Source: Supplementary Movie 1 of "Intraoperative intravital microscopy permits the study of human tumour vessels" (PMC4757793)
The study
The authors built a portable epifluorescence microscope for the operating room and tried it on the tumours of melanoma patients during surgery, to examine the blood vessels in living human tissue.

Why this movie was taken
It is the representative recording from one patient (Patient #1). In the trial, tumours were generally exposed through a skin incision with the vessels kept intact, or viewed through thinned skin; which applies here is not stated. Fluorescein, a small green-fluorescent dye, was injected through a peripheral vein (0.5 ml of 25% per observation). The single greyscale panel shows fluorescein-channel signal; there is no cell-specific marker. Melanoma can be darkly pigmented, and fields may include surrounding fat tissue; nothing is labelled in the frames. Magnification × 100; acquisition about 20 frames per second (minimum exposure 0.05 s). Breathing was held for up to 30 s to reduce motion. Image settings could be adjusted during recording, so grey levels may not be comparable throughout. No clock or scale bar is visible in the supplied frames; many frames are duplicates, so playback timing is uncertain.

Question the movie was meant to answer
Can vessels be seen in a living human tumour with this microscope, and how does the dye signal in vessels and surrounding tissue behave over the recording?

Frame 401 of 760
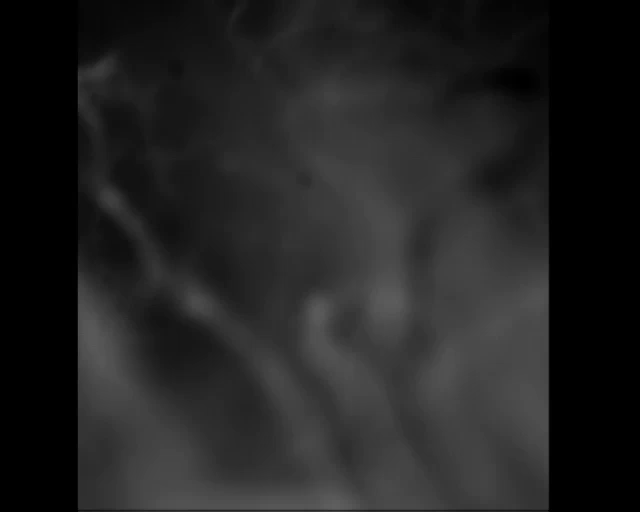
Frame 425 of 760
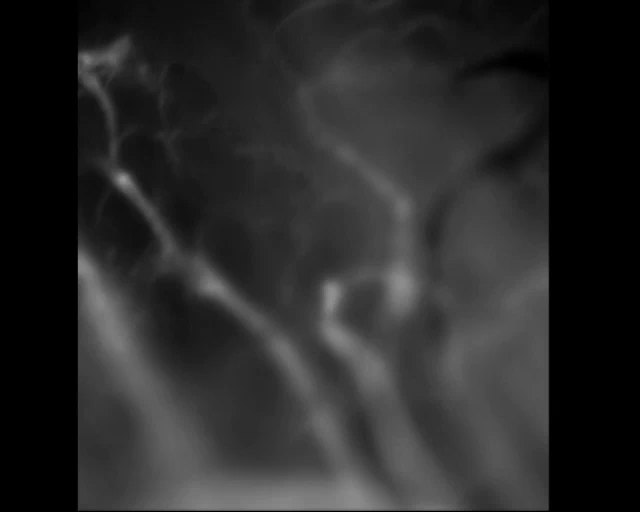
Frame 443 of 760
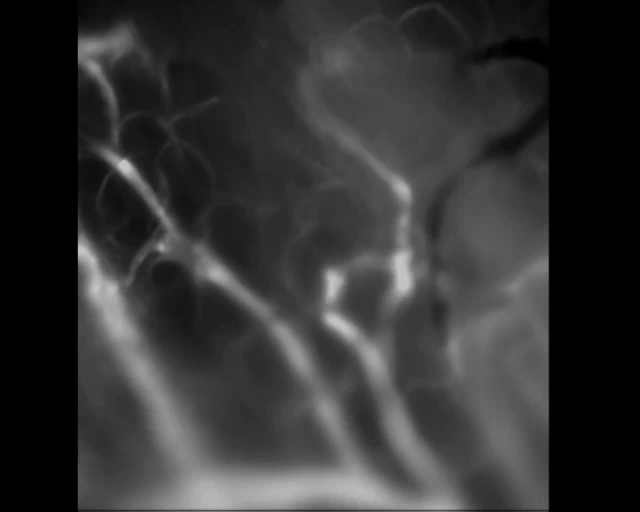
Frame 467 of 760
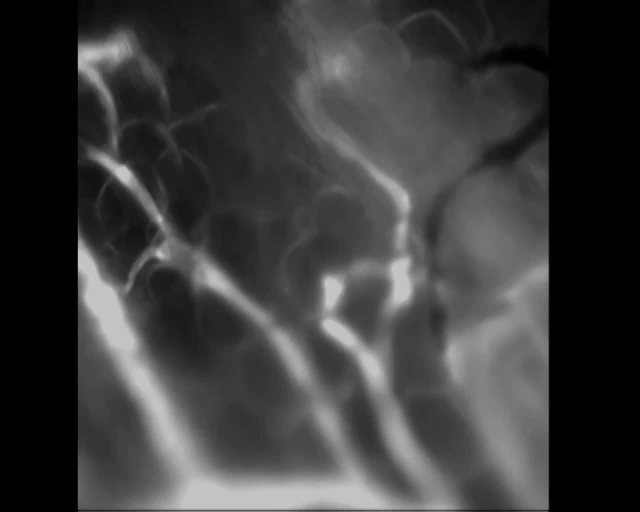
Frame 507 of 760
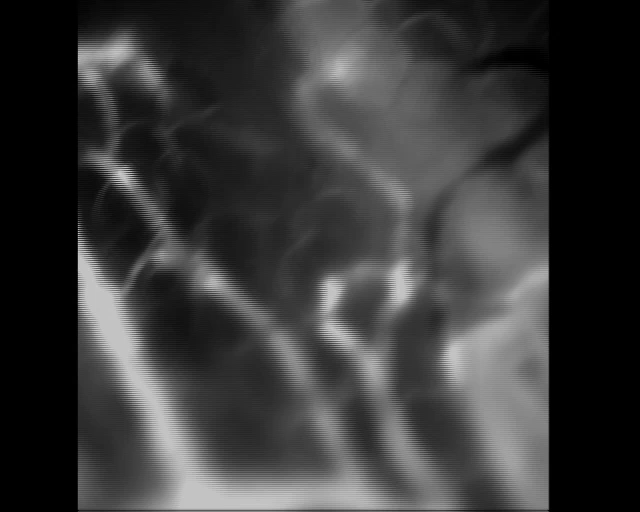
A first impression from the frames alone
Dye appears to wait at the bent vessel before entering a vessel that already carries flow. Seen: the bent vessel is bright by about 412-425, but the slow vessel beside it gains clear signal only around 513-542, although beads moved through it before the bolus. The visible separation is only about one or two adipocyte widths, and the bead speed in the notes (about one width in 16-20 frames) predicts a delay of tens of frames, not about 100. A dim gap between them also persists in most views. Inference: the true feeder may be a longer or deeper route, flow may have paused, or the branch may receive blood poor in dyed plasma. Slow speed within the visible vessel does not by itself account for the wait.

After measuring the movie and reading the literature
Late-filling vessel: slow flow accounts for the wait
In one melanoma patient's recording, dye reaches one small vessel later than its neighbour, and the slow speed of the blood in that vessel at that moment is enough to account for the wait without a hidden detour or a stop.

In this recording from one melanoma patient, dye fills a bent vessel at upper left and, later, a slow vessel that crosses the fat to its right. The first reader judged the wait too long for the distance and bead speed, and proposed a hidden feeder, a pause, or blood poor in dyed plasma. This rests on one vessel pair and one dye arrival. No focal series exists to trace the gap, and the other three movies show no dye arrival in the sampled frames.

The wait is real but shorter than it looks. Dye is detected at the end of the bent vessel at frames 427-443 and at the start of the slow vessel at 495-513, a lag of 68-70 frames at 3 of 3 thresholds; at half-rise it is roughly 90. The display was rescaled at 499-529, which made the onset look later and sharper, but the rise had begun before it.

The reader's bead speed came from an earlier period. Beads moved at about 3 pixels per frame at 225-300, but at a median of 1.0 at 415-485 (5 of 6 windows above the null) and 1.8 at 490-531 (4 of 4). They did not stop. At 3 pixels per frame the trip would take 34 frames; at the measured speeds it takes 75-81, or 56-63 if the gap runs half as fast again. The observed 68-70 lies between, so a direct path suffices. The comparison is made in frames over one period, so it does not depend on playback rate. Whether blood truly slowed in real time does: a heartbeat-like rhythm was clear before the dye (p=0.006) but not during arrival (p=0.19).

The gap is probably a poorly seen part of the same vessel. After filling, two dark streaks run through it. A path test favoured continuity in 6 of 6 comparisons, though that null may be lenient; an earlier, stricter version was borderline for one streak, and a flank shared some signal.

One result does not fit simple transport at bead speed. Dye reaches 7 of 13 downstream sites within 16 frames of prediction, but the 6 farthest are 31-47 frames late. Dilution of the front or plasma separation could do this; neither was tested. The cause of the slow spell is also untested.

The source paper gives no arrival times; Figure 2a shows this field before the late vessel fills. Sequential vessel filling is routinely measured in melanoma xenografts (PMC8426228). What remains is a modest human example, with a caution that an early still can show a flowing vessel as unfilled.

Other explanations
Hidden longer or deeper feeder: about 10%. For: gap stays dim; one borderline gap test. Against: later streaks pass through it; no extra path length is needed (observed lag is not longer than the direct-path prediction).
Plasma-poor branch (skimming) or dilution as the main cause: about 8%. For: gradual front; the 6 distal sites lag by 31-47 frames. Against: contrast at s=170 ends at 69-87, above s=70 at 50-60; the lag to s=170 needs no such effect. A minor contribution is not excluded.
Complete flow pause: about 3%. Against: bead motion in 5 of 6 windows at 415-485 and 4 of 4 at 490-531.
Display or focus artefact alone: about 4%. It hides 397-415 and sharpens the apparent onset, but onset precedes the rescale and the front moves on after it.

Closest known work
Nearest opened: PMC8426228 (passages). First-pass dye movies of melanoma xenografts give a per-vessel 'blood supply time'; arterioles, capillaries and venules fill in sequence. Same: staggered arrival read from dye curves. Differs: mice, large dextran. Left as new: only one human example in which a delay is compared with bead speed in the same vessel.
PMC7925603 (opened, passages): human peritoneal tumours, slower flow and more non-functional vessels than control; no arrival delays in the passages read.
PMC5363551, PMC3489843 (search abstracts only): same assay in melanoma xenografts.
PMC2033835 (abstract only): red-cell flux changes at least twofold in over half of mouse tumour microregions within 60 min; laser Doppler, minutes rather than seconds.
PMC4757793: source paper (opened).

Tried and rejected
Single-lag cross-correlation across the gap was aliased by roughly repeating streaks (lags of -40, 28 and 118 frames for similar pairs). Greedy streak tracking was replaced by a least-cost path with time-shift nulls. Speed windows at or near the null (85-109, 193-217, 397-409, and 421 at r=0.19) were not relied on. The heartbeat clock was dropped as proof of constant playback. No conversion to µm/s, as this movie has no clock or scale bar. My earlier statement that distal arrival lags by up to 30 frames was too low; it is up to 47.

